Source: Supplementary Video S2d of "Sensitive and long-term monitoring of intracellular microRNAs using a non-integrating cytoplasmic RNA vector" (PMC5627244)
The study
The authors build a non-integrating cytoplasmic RNA vector that carries fluorescent reporters, and test whether it can follow microRNAs in living cells while cell identity is being changed.

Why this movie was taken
It is part of the control for time-lapse imaging of miR-124 during attempted direct neuronal conversion. Mouse embryonic fibroblasts were co-infected with a vector expressing ASCL1, BRN2, MYT1L and NEUROD1 (factors used to induce neuronal conversion) and a control sensor, SeVdp-scrT. The sensor encodes EGFP, with four copies of a scrambled sequence in its 3' UTR in place of miR-124 target sites, and Keima-Red, with no target sites, as internal reference for infected cells. This single-panel movie shows only the Keima-Red channel (red pseudo-colour); the companion EGFP movie is separate. Widefield fluorescence, 54 frames; printed clock runs from 0 to about 5 days 19.5 h (about 2.6 h per frame if evenly spaced). The delay between infection and clock zero is not stated. Scale bar 100 µm.

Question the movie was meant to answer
How do Keima-Red signal and the shape of the labelled cells behave over time in the control-sensor culture?

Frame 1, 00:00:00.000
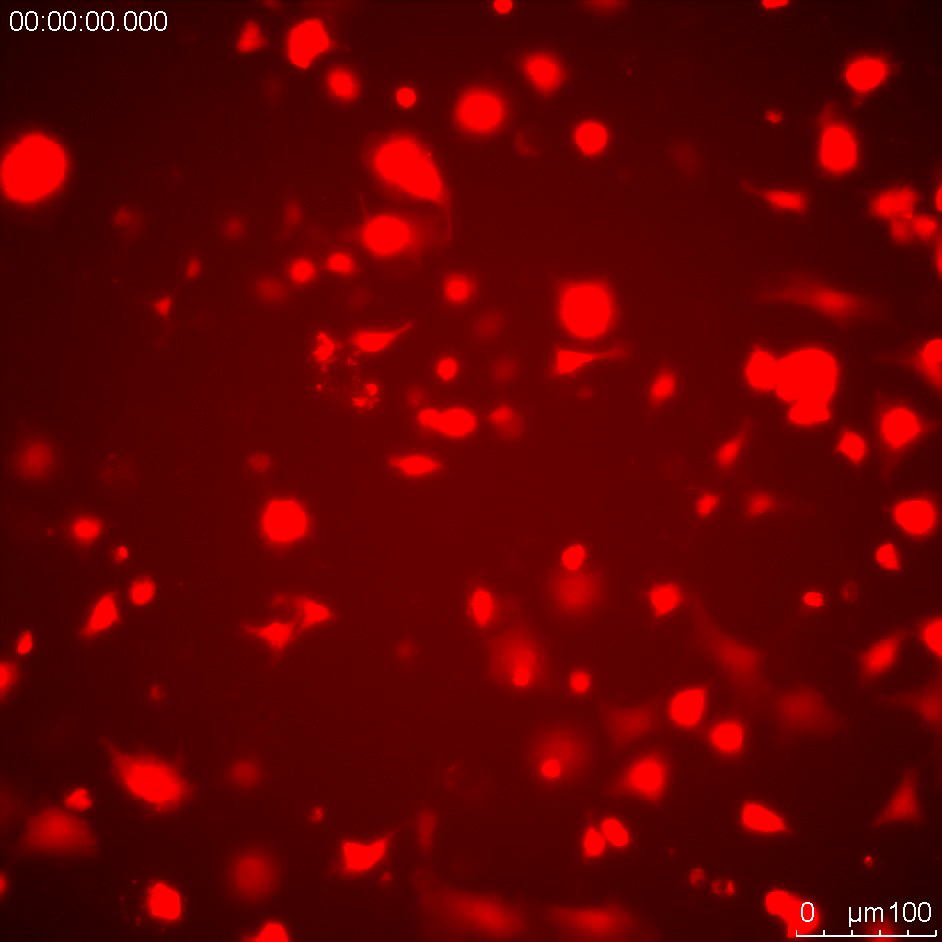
These are mouse embryonic fibroblasts carrying Sendai vectors whose RNA genomes stay in the cytoplasm, where the viral polymerase copies them and transcribes their genes without integrating into host DNA. One vector supplies ASCL1, BRN2, MYT1L and NEUROD1, which can switch on neuronal genes and, in other work, turn fibroblasts into neuron-like cells. The other carries the sensor. miR-124, which rises in neurons, represses mRNAs bearing its sites, but Keima-Red mRNA has none, so its signal reports vector RNA expression and protein retention in infected cells, not miR-124. The movie asks whether that reference lasts as the cells change shape.

At clock zero, the cells already express the sensor, but unequally: some saturate the detector while others are barely visible, probably reflecting different vector loads, protein accumulation and cell thickness. Saturation and out-of-focus light hide further differences. A few cells remain broad, faint and fibroblast-like, whereas many are compact, round, spindle-shaped or triangular with short tapering processes. None shows a clear long, branched neurite. Compact shape could mean early conversion, poor adhesion, division or stress, and cannot establish neuronal identity. A cluster of bright fragments left of centre suggests that at least one cell has died. Uninfected cells are invisible here.

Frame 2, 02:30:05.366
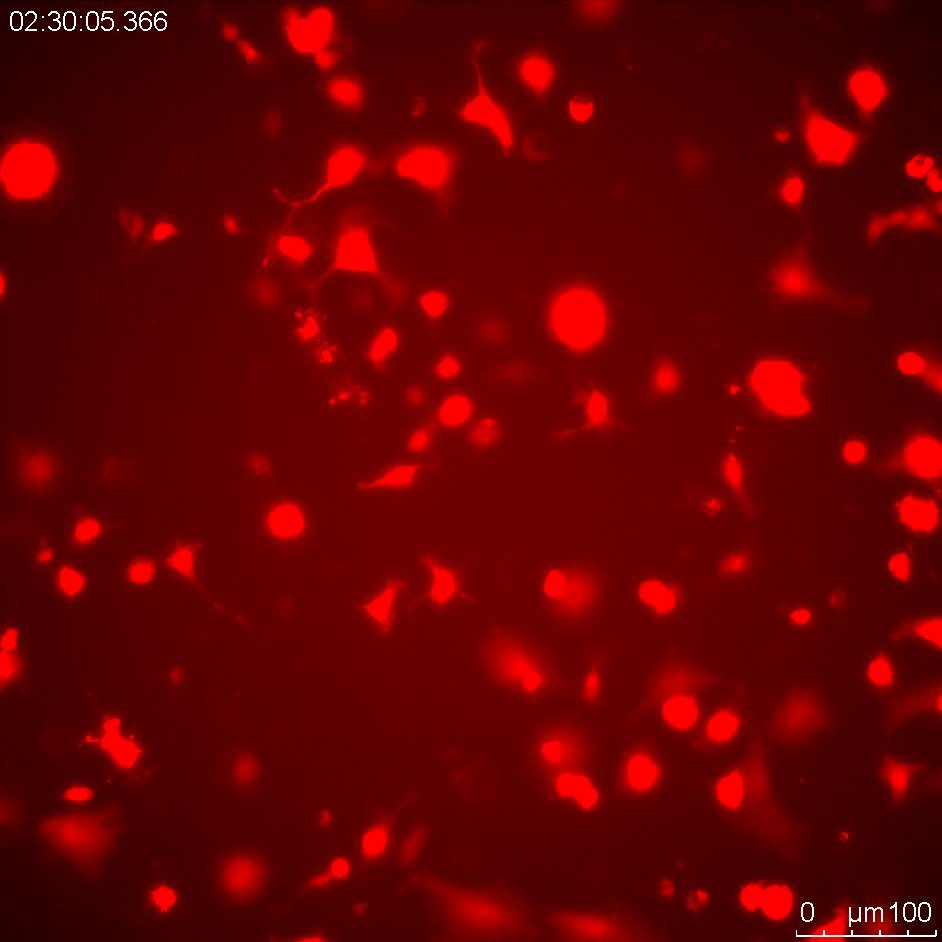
The infected cells are remodelling and moving quickly while Keima-Red stays strong. Within 2.5 hours, a cell in the upper centre, apparently the one that was round at clock zero, has become angular with a thin process. Nearby, another cell carries a slender process that bends and seems to fork, and a third has extensions at its base. Such changes need actin and microtubule rearrangement and new adhesions. They could be early neurites, but fibroblasts also leave thin trailing tails as they crawl, so length alone does not show conversion. Many mobile cells cannot be matched with certainty across this gap, whereas several large round cells have barely moved.

Not all cells are coping: a broad, spread cell at lower left appears to have contracted into a lobed, blebbed mass, probably dying, and the fragments left of centre persist. Saturation prevents judging whether expression rose in the brightest cells.

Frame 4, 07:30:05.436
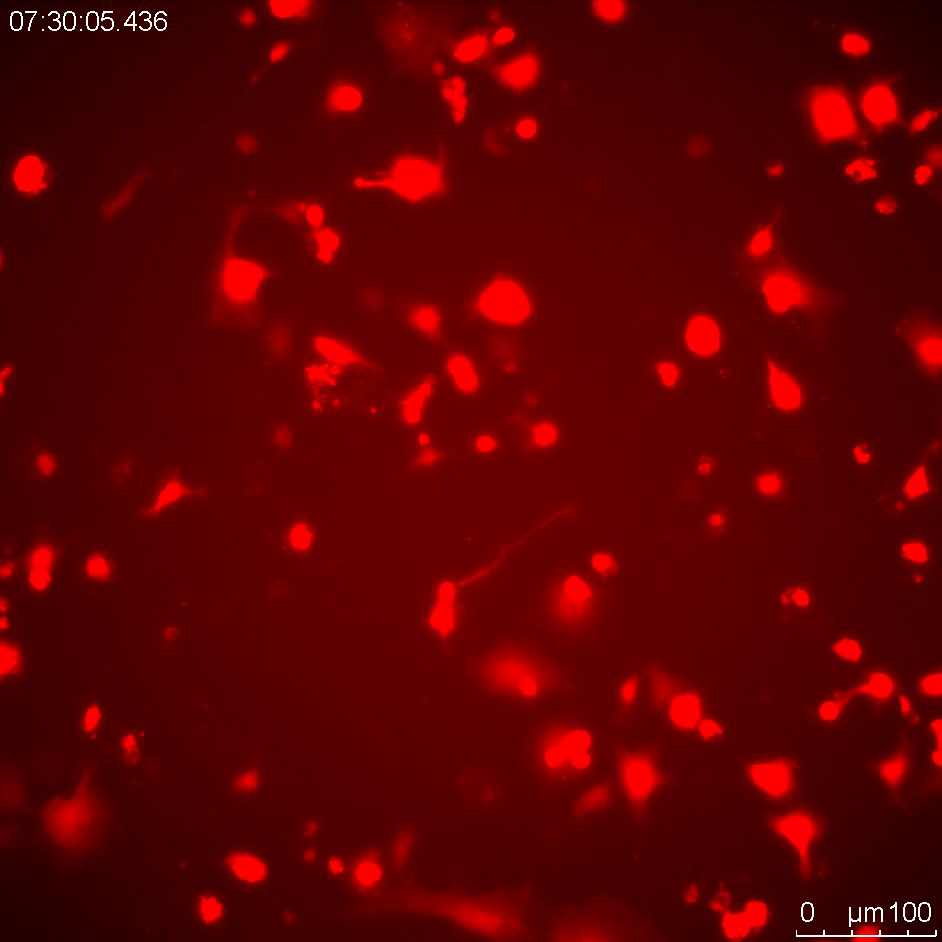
The infected cells are extending and withdrawing processes within hours, so a thin extension is still a poor sign of neuronal identity. The forked process near the upper centre was gone by about 5 h, while a cell in the middle now carries an unbranched process roughly 100 µm long that was absent then. If grown outward, it advanced at some 40 µm/h or more, fast for a neurite. It could equally be a tail left by a migrating cell, since many cell bodies have shifted tens of micrometres.

Death continues alongside this remodelling. The angular, long-tailed upper cell apparently broke into lobes, and the blebbed lower-left mass has dwindled, strengthening the earlier reading that it was dying. The large round cell at the left edge has contracted and become irregular. The large central one has also shrunk and drifted, perhaps losing adhesion. Surviving cells still express Keima-Red strongly, although saturation hides moderate changes.

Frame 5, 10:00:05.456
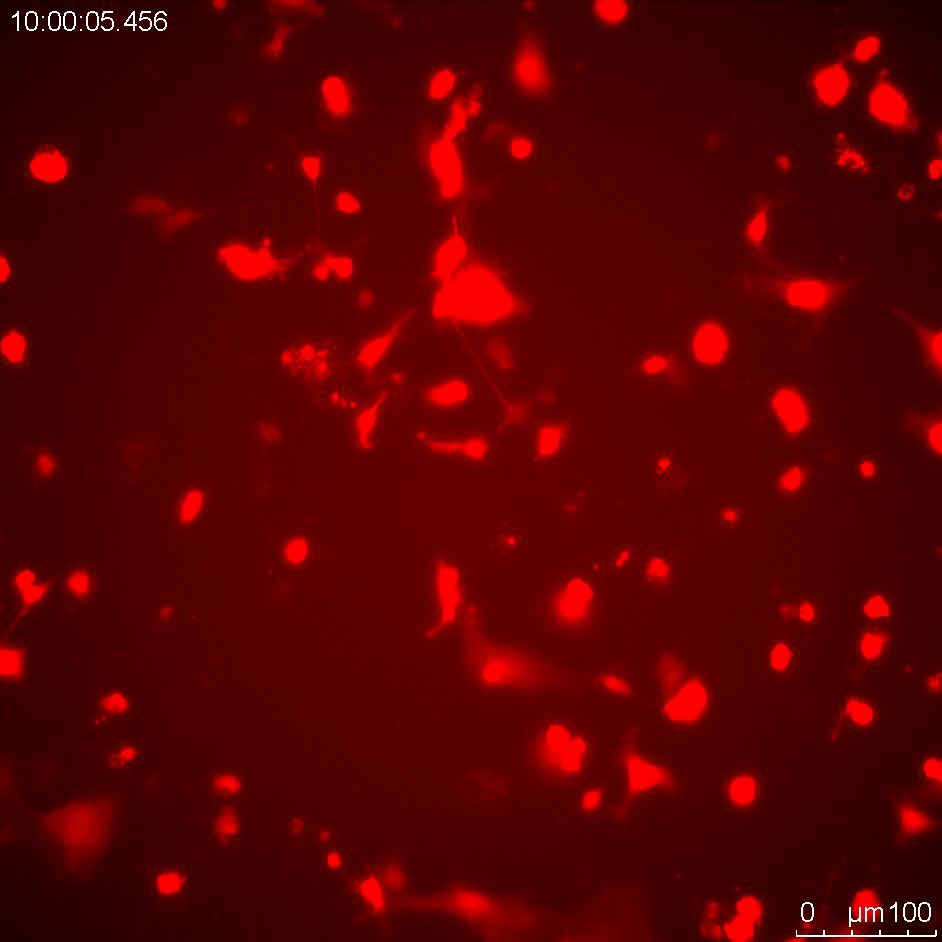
The infected cells keep swapping shapes rather than settling into one. The roughly 100 µm process on the middle cell is gone, leaving a compact, elongated body with a short tail, so that extension was transient and not a stable neurite. Meanwhile a thin, straight process about 80 µm long now runs from beside the large central cell to a small splayed tip. That tip could be a growth cone, but a stretched tail still anchored to the dish would look similar. Another slender tail, on a small upper-left cell, points back toward where a cell sat 2.5 h earlier, which favours migration.

The large central cell, if it is the same one, has broadened and gained spiky edges, so my suggestion that it was losing adhesion now looks doubtful; it is probably spreading again. By contrast, the broad upper-left cell has lost its faint skirt and become lumpy, suggesting contraction or stress. Keima-Red remains strong in most labelled cells.

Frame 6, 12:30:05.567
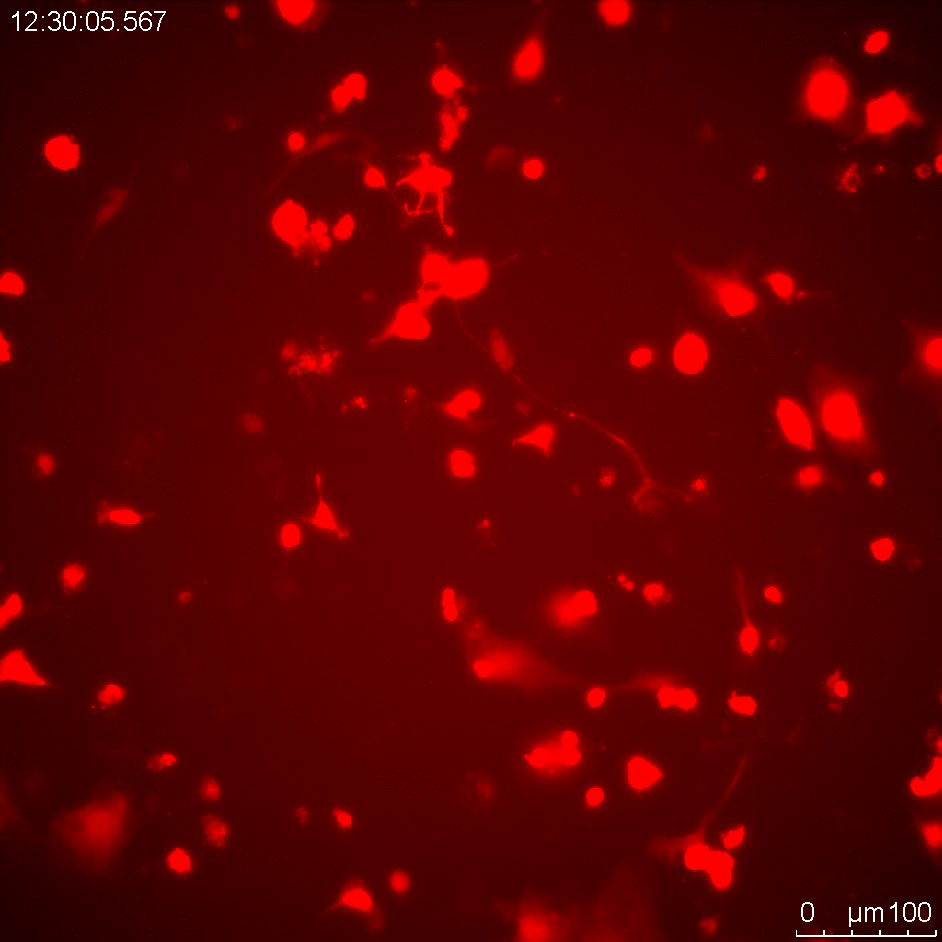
The strongest sign yet of real process outgrowth comes from the large central cell group. The thin process seen 2.5 h ago now curves for nearly 200 µm, up from about 80 µm, and its splayed tip has moved outward, apparently with a side branch, while its base stays beside the same cells. A tail left by a departing cell would keep its tip anchored as the body moved off, so this favours a neurite-like extension led by a growth cone. About 45 µm/h is fast, however, and a small migrating cell drawing out a tether remains possible. Shape alone does not prove neuronal identity.

Just above, a previously smooth, elongated cell, if correctly matched, has become spiky with several short, kinked processes. These could be new protrusions or retraction fibres left as it contracts. The large central cell has rounded again, so its spreading was transient. Keima-Red remains strong, and reaches into the long process.

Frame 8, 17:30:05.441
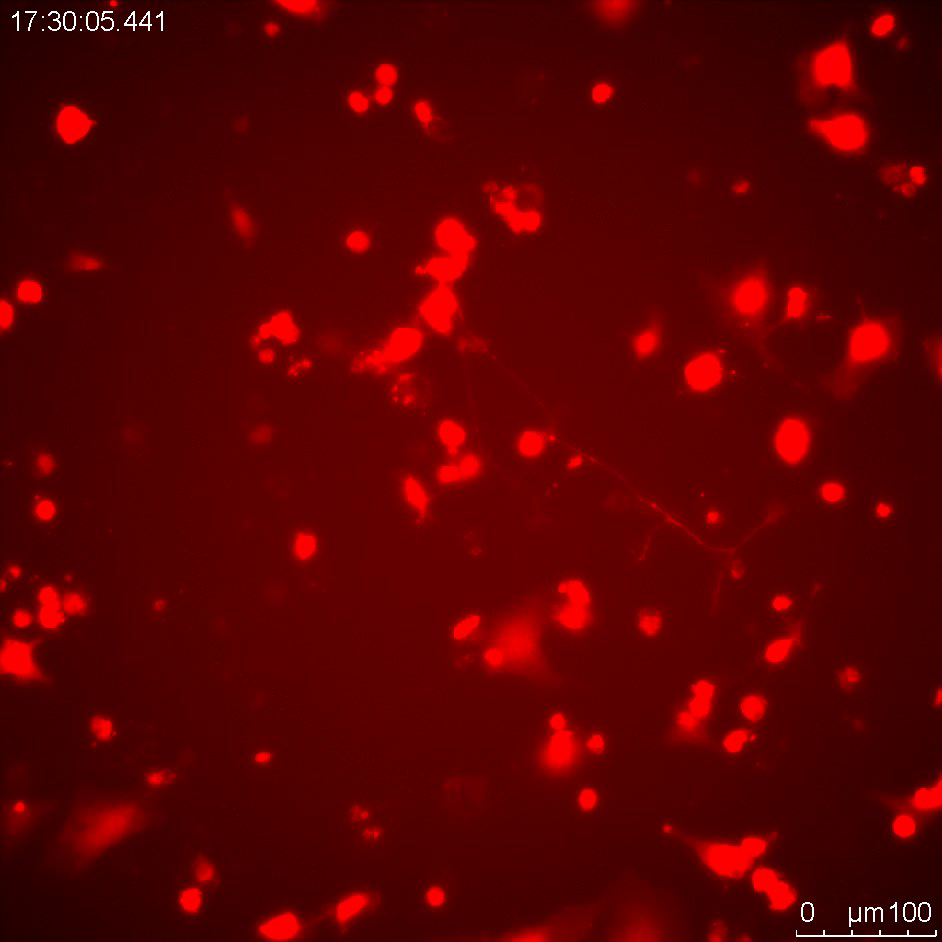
The long process from the central cell group is now behaving much more like a growing neurite. It first lengthened from about 200 to roughly 270 µm, then its leading end stalled and split into two arms, each some 40 µm long, while a short side branch appeared behind the fork. Its tip carries no visible cell body, which weakens my migrating-cell tether explanation. Advance followed by splitting fits a growth cone dividing, with microtubules probably entering both arms. A second, fainter process about 100 µm long also arose from this group and seems to persist. Small bright beads along the first could be varicosities or cargo, but also early stress. None of this proves neuronal identity.

Most cells show no such outgrowth. The spiky cell above the group apparently lost its processes and rounded up against it, favouring retraction. Nearby, the large lumpy upper-left cell has probably broken into lobes and fragments, so death continues. Keima-Red stays strong in intact cells.

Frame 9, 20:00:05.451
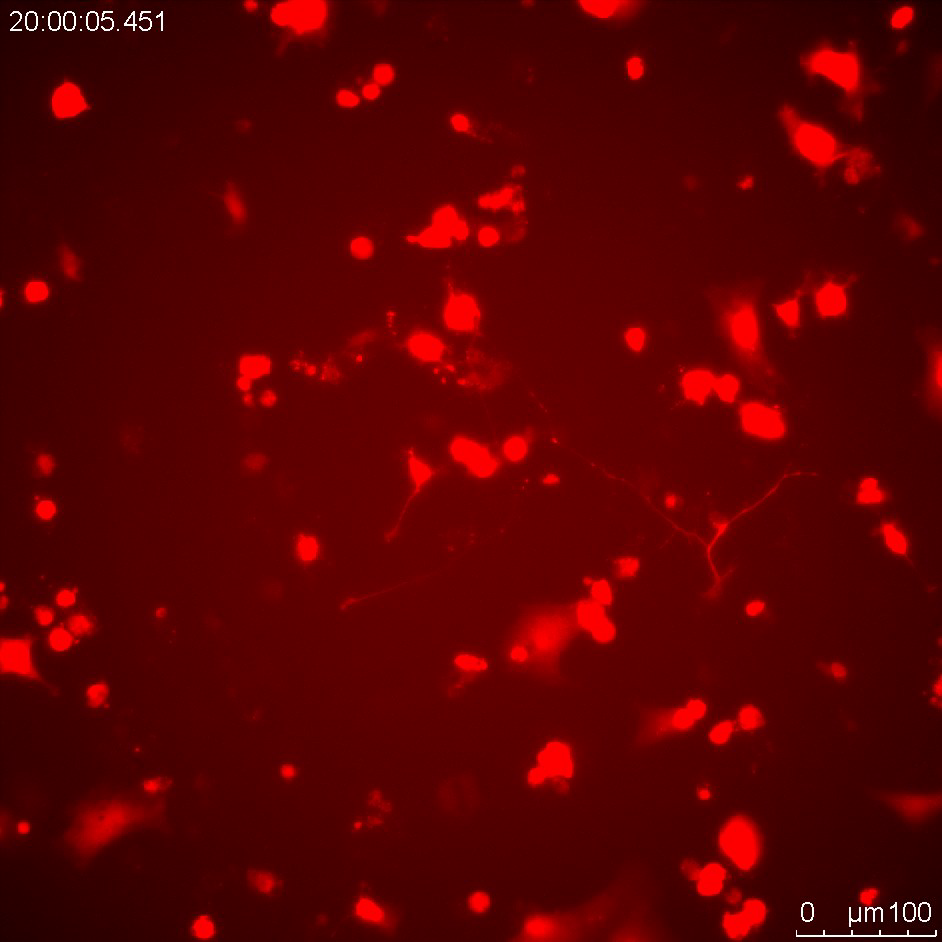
The forked process has resumed growing, but mostly through one arm. The upper arm has roughly doubled to about 100 µm and bent near its tip, some 20 µm/h, while the lower arm has stayed near 40 µm with a splayed end. Such unequal growth suggests that microtubules and membrane are being delivered preferentially to the upper arm, strengthening the neurite reading. The fork is now brighter and thicker, whereas the stretch nearest the cell group has become faint and beaded beside a hazy, granular mass. Cytoplasm may have moved outward, but the thinning could also mean early degeneration or a failing link to the cell body.

More cells may be joining in. A small central cell has drawn out a tail of about 50 µm, though its body also shifted away from the tip, so migration could explain it. Below it, another process, at least 80 µm long, ends in a small bright tip with no visible soma; its origin is unclear. Most cells remain compact and intensely Keima-Red-positive, and fragments persist.

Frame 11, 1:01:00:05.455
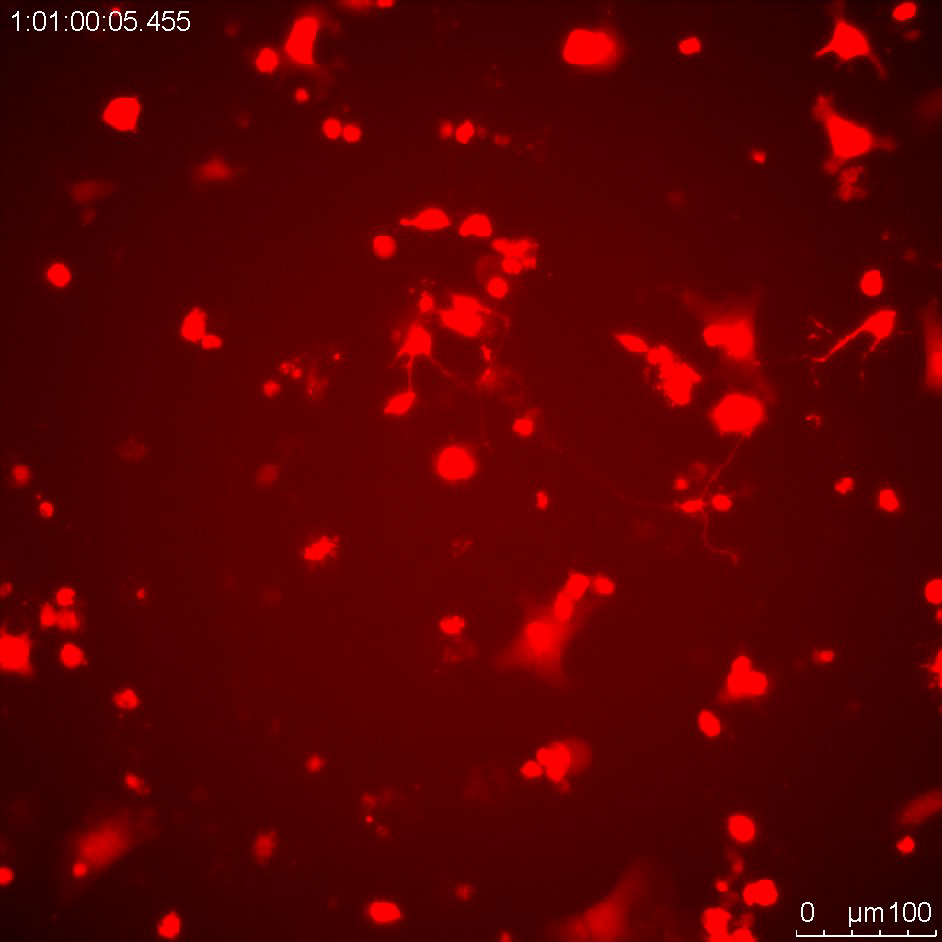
The infected cells are still building and dismantling processes, and the long forked one is proving less stable than it looked. Its upper arm was gone by about 22.5 h, while the distal process ran the other way, some 60 µm beyond the old lower tip, with a small terminal fork. Now that extension has shortened, and a new upper arm of about 55 µm reaches the large polygonal cell. My suggestion of preferential delivery to the upper arm was therefore premature; exploratory branching with retraction fits better. The fading proximal stretch and a bright swelling near the fork leave early degeneration, or a small soma moving along the process, possible.

A cell near the right edge is now the most neuron-like, with a thick, tapering, branched process continuing as a fine fibre, together about 85 µm. A central-group cell has also become angular with two thin processes. However, the 50 µm tail and the isolated 80 µm process seen at 20 h have disappeared. Keima-Red remains strong.

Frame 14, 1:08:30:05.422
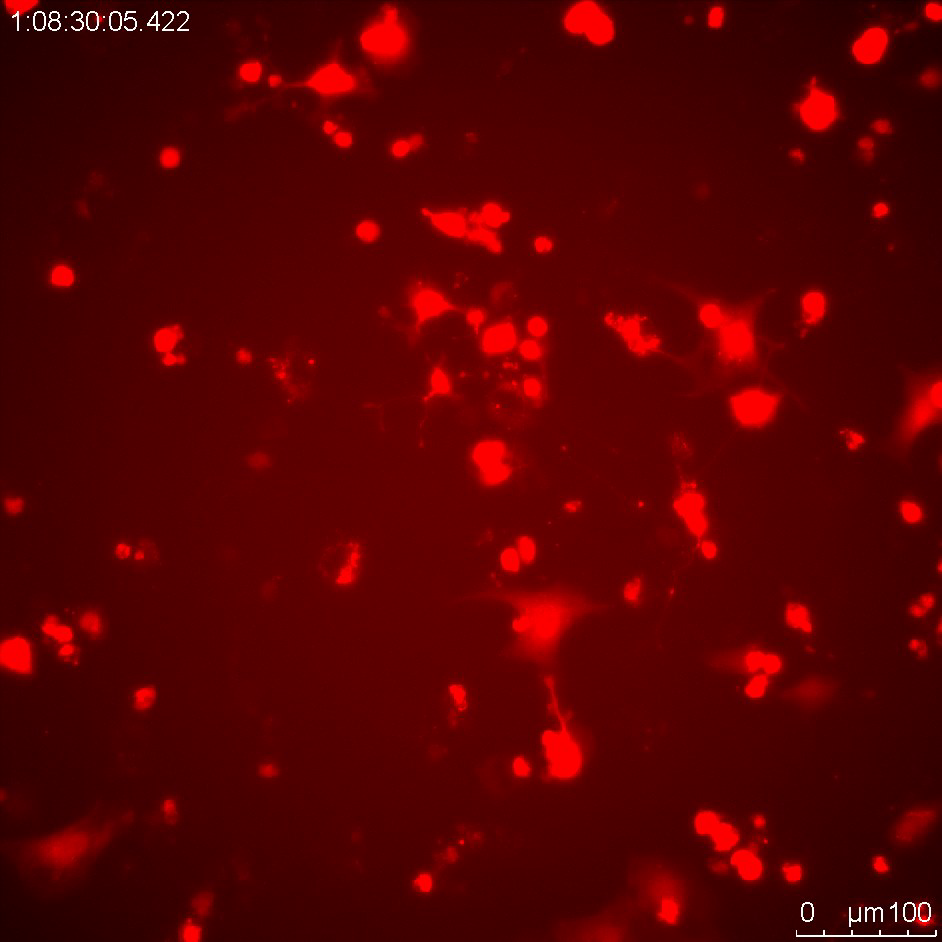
The infected cells failed to hold their longest outgrowths. The forked process first recovered: by about 27.5 h its lower arm reached roughly 90 µm, and the swelling at the fork became a triangular, soma-like body, so part of this structure may belong to a small cell there rather than to the central group. A granular cell clump then settled against it, and now the proximal stretch survives mainly as isolated beads and the lower arm is faint and dotted. This resembles neurite fragmentation as the cytoskeleton breaks down, supporting the earlier degeneration suggestion.

The neuron-like cell near the right edge lost its branched process within 2.5 h and apparently rounded up; its two angular upper-right neighbours rounded too. A straight fibre of at least 180 µm, entering from below, came and went within 5 h, perhaps a tether. Below the large spread cell, a clump now bears a thick process of about 45 µm. Spread, fibroblast-like cells persist, and Keima-Red remains strong in intact cells.

